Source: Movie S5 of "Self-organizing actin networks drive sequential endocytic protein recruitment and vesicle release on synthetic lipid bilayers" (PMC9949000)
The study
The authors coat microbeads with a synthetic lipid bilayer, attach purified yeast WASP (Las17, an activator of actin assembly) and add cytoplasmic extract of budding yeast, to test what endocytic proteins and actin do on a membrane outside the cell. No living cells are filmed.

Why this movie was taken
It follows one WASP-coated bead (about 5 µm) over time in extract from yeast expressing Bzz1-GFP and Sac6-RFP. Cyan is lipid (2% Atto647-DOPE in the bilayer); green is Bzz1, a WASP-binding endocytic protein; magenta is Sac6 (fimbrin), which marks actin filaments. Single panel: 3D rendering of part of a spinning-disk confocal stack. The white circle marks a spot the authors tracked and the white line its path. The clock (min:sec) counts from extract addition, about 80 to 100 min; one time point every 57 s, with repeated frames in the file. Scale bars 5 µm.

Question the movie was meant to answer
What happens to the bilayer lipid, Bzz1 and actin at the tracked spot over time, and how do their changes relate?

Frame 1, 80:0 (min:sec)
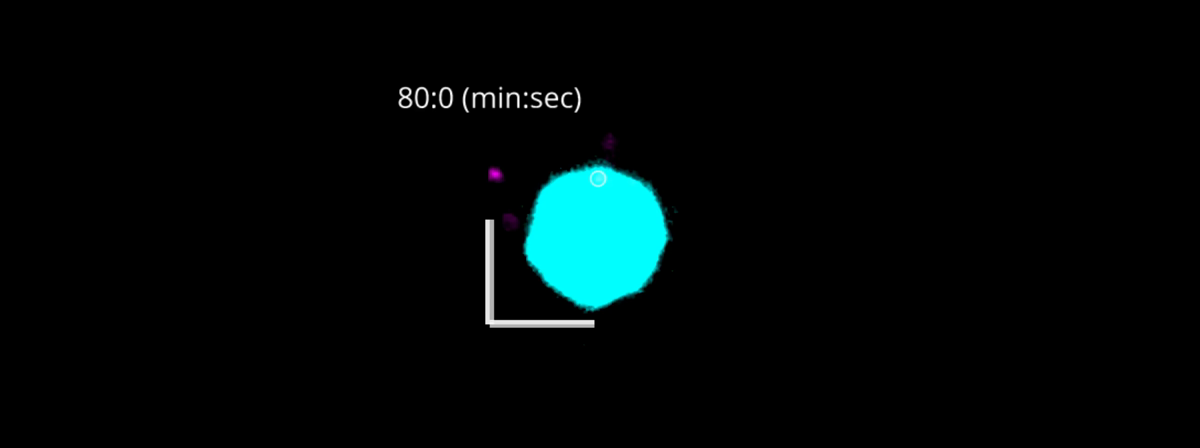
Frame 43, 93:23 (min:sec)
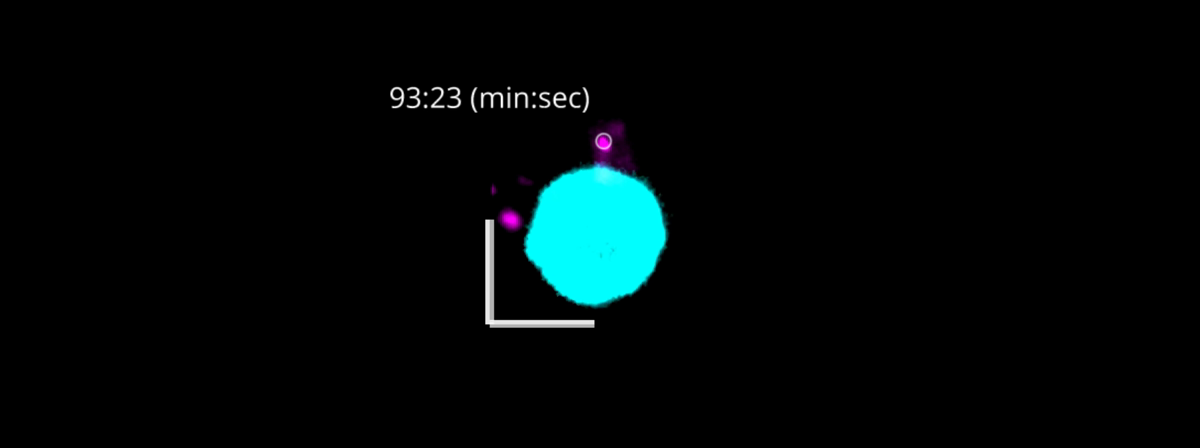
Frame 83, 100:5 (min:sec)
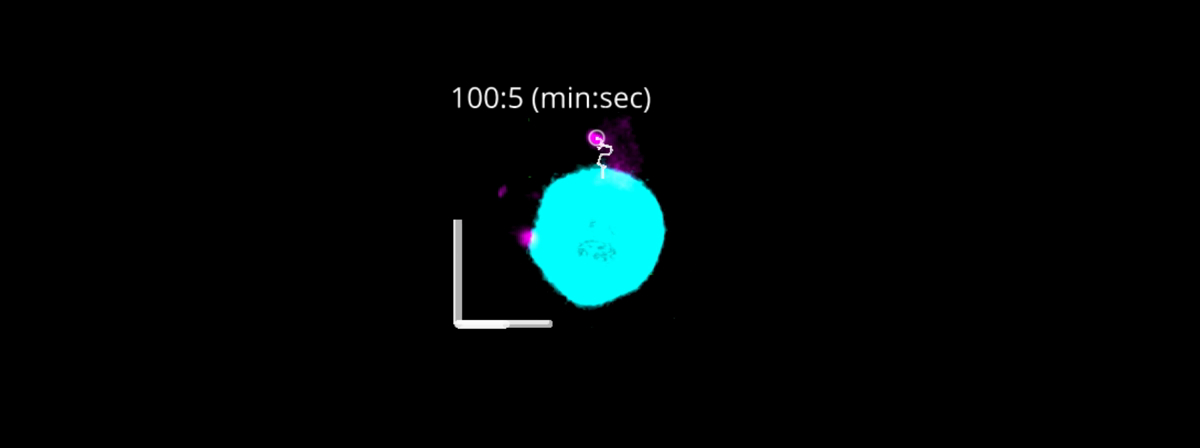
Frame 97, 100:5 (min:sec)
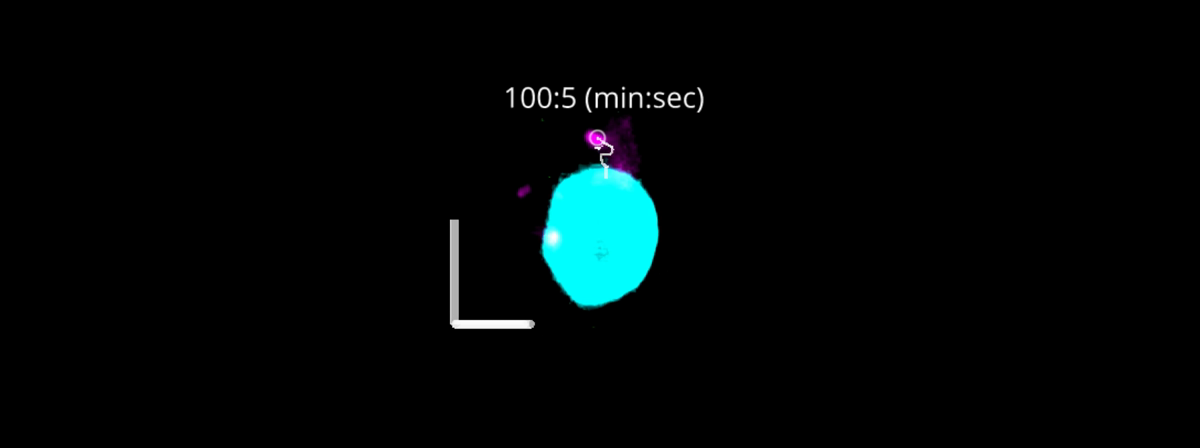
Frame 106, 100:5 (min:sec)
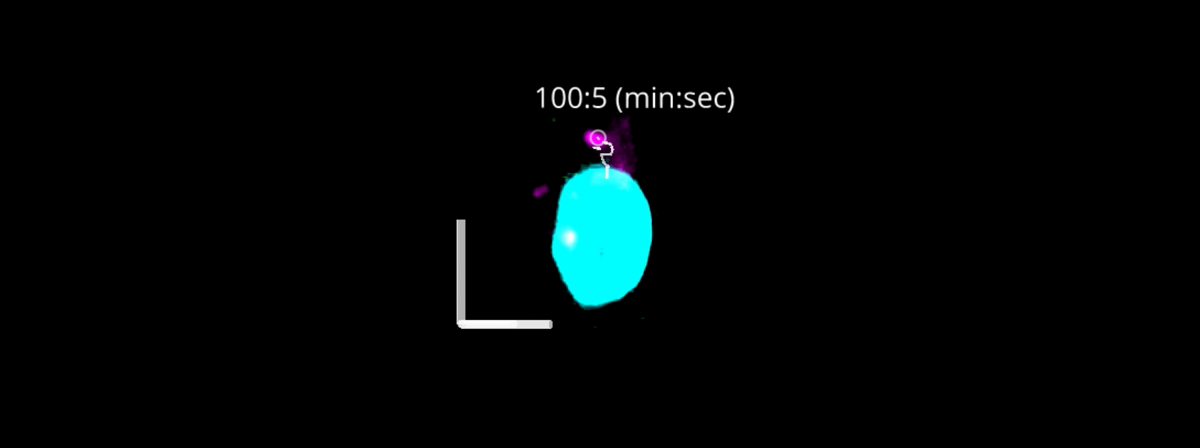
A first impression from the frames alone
The 'released' actin does not diffuse away, so something unseen probably holds it. Seen: after a gap opens at 87:39, the tracked Sac6 spot stays within about 1 to 2 µm of its exit site for more than 12 minutes. In the face-on view it shifts only about 0.4 µm net after 93:23. The flank patch also stays within about 1 µm of one place for 20 minutes with no visible contact with the bead. Established: a free submicron particle, even in fluid several times more viscous than water, should diffuse microns in one 57 s interval. Inference: the actin is embedded in a network too dim to display, stuck to the coverslip, or tied to the bilayer by a thin tubule or filaments. A visible gap is therefore not full release, and the lipid may have left as a held bud or tubule rather than a free vesicle.

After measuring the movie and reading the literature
Pulled-off vesicle stays beside its visible actin plume
In this one event the spot of lipid and actin pulled off the bead does stay close by, and brightening the movie shows it in or against a dim actin plume rooted on the bead; whether that plume holds it was never tested.

First, what is missing: nothing in these files tests what holds the spot. That needs fast tracking, inert particles, or a cut after exit.

The first reader noticed that the 'released' spot does not drift away and argued that something unseen must hold it. The staying is real, in one of one tracked event. The spot is 1.85 µm from its start by 93:23, then stays within 0.38 x 0.54 µm. A free half-micron particle should give about 40 µm² per interval at five times water's viscosity, and 2 µm² at a hundred times; the measured value is 0.07. Circle and actin disagree by up to 0.3 µm, so part of even that is tracking error.

The gap reported at 87:39 comes from display contrast. Brightened, a magenta plume joins spot and bead. In 14 of 14 time points the path stays at or above 60 of 255, while most of the empty rim reads 0 to 1. So a plausible holder is plainly recorded.

Some measurements go the other way. The path weakens from 161 to 60. At the last time point the spot hangs on the plume's side, with a dark gap straight below it in tilted views, and the actin around it falls to 0.56 of the annulus. The spot also jumps 0.8 µm and largely back at frames 35 to 41, so it is not rigidly held.

Counting the main movie, three of four event movies show the spot in or against bead-rooted actin. In S8 the actin cloud swings from 5 to 133 degrees round the bead and the dot goes with it by eye. That speaks against glass, but a tubule would do the same. S6 ends too early. S4 shows lipid dots outside a tail.

The flank patch is weak evidence. It lies 0.14 to 0.52 µm from the bead edge and its bridge comes and goes.

The paper already has most of this: embedded lipid structures, propulsion of about 2 µm, tubules, and the admission that EM cannot tell contiguity, with plateaus in Figures 3B, S4 and S5. It does not, in the text I read, take the plateau as holding. In living yeast, vesicles probably diffuse freely after scission.

What is left is a caution: distance shows transport, not scission. Figure 3A shows a separate lipid dot with no visible thread, but a narrow tubule could be missed. I score it low: real confinement, a probable and mostly published cause, and a wrong premise about an unseen holder.

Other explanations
1. Thin lipid tubule still joins bud and bead. FOR: Figure S3 shows tubules in tails; authors lack 3D EM information on contiguity; co-motion in S8 fits; the bluish speck in a check could be a remnant. AGAINST: Figure 3A's lipid row shows a separate dot from 85:45 with no visible thread, but a narrow tubule could be missed. As sole holder 10%; present together with actin about 25%, undecided.
2. Stuck to the coverslip. FOR: no slide coating found in the passages read. AGAINST: the spot moved outward and makes excursions; S8 swings. 5% for the spot, about 25% for the flank patch.
3. Extract gelled or very viscous. FOR: several pieces are nearly static. AGAINST: a small off-bead piece at left shifts and disappears between time points, though slab edges could also do that. No inert particle to test. 8%.
4. Free diffusion with chance return. Lag-1 MSD is 30 to 600 times below a 0.5 µm free particle at 100 to 5 cP after 93:23, and 17 to 340 times below over frames 23 to 61. Below 1%.
5. Tracking or display artefact. Circle and Sac6 agree to within about 0.3 µm, so confinement is real; the apparent gap at 87:39 is display contrast. Below 3% for confinement.

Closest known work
Nearest opened: PMC9949000 (source): same event and plateau, vesicles embedded in tails, tubules, contiguity caveat. Left as new: only the argument from absent diffusion, and applying the contiguity caveat to the time-lapse. PMC4357291, Picco 2015 (opened at passages): in living yeast the actin-covered vesicle's trajectory gets noisier after scission, read as probable free diffusion; here the spot stays confined beside a micrometre-scale bead-rooted plume. PMC4775215 (not opened; listing): abnormal actin concentrations with endocytic compartments in a yeast mutant; different system. PMC10235984, the PNAS version, could not be opened, so its wording is unknown.

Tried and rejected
Magenta-only path test gave 0 because the magenta-to-cyan boundary cancels in that measure; replaced by a blue-channel path with the empty rim as comparison, which mixes lipid and Sac6. White-pixel circle centres were contaminated by highlights and replaced by ring matching. Ring matching in S8 snaps to bead highlights in many frames, so no S8 vesicle track is claimed. S8 Sac6 angles before frame 29 are erratic and not used. No extract-specific viscosity found, so values up to 100 cP were assumed.

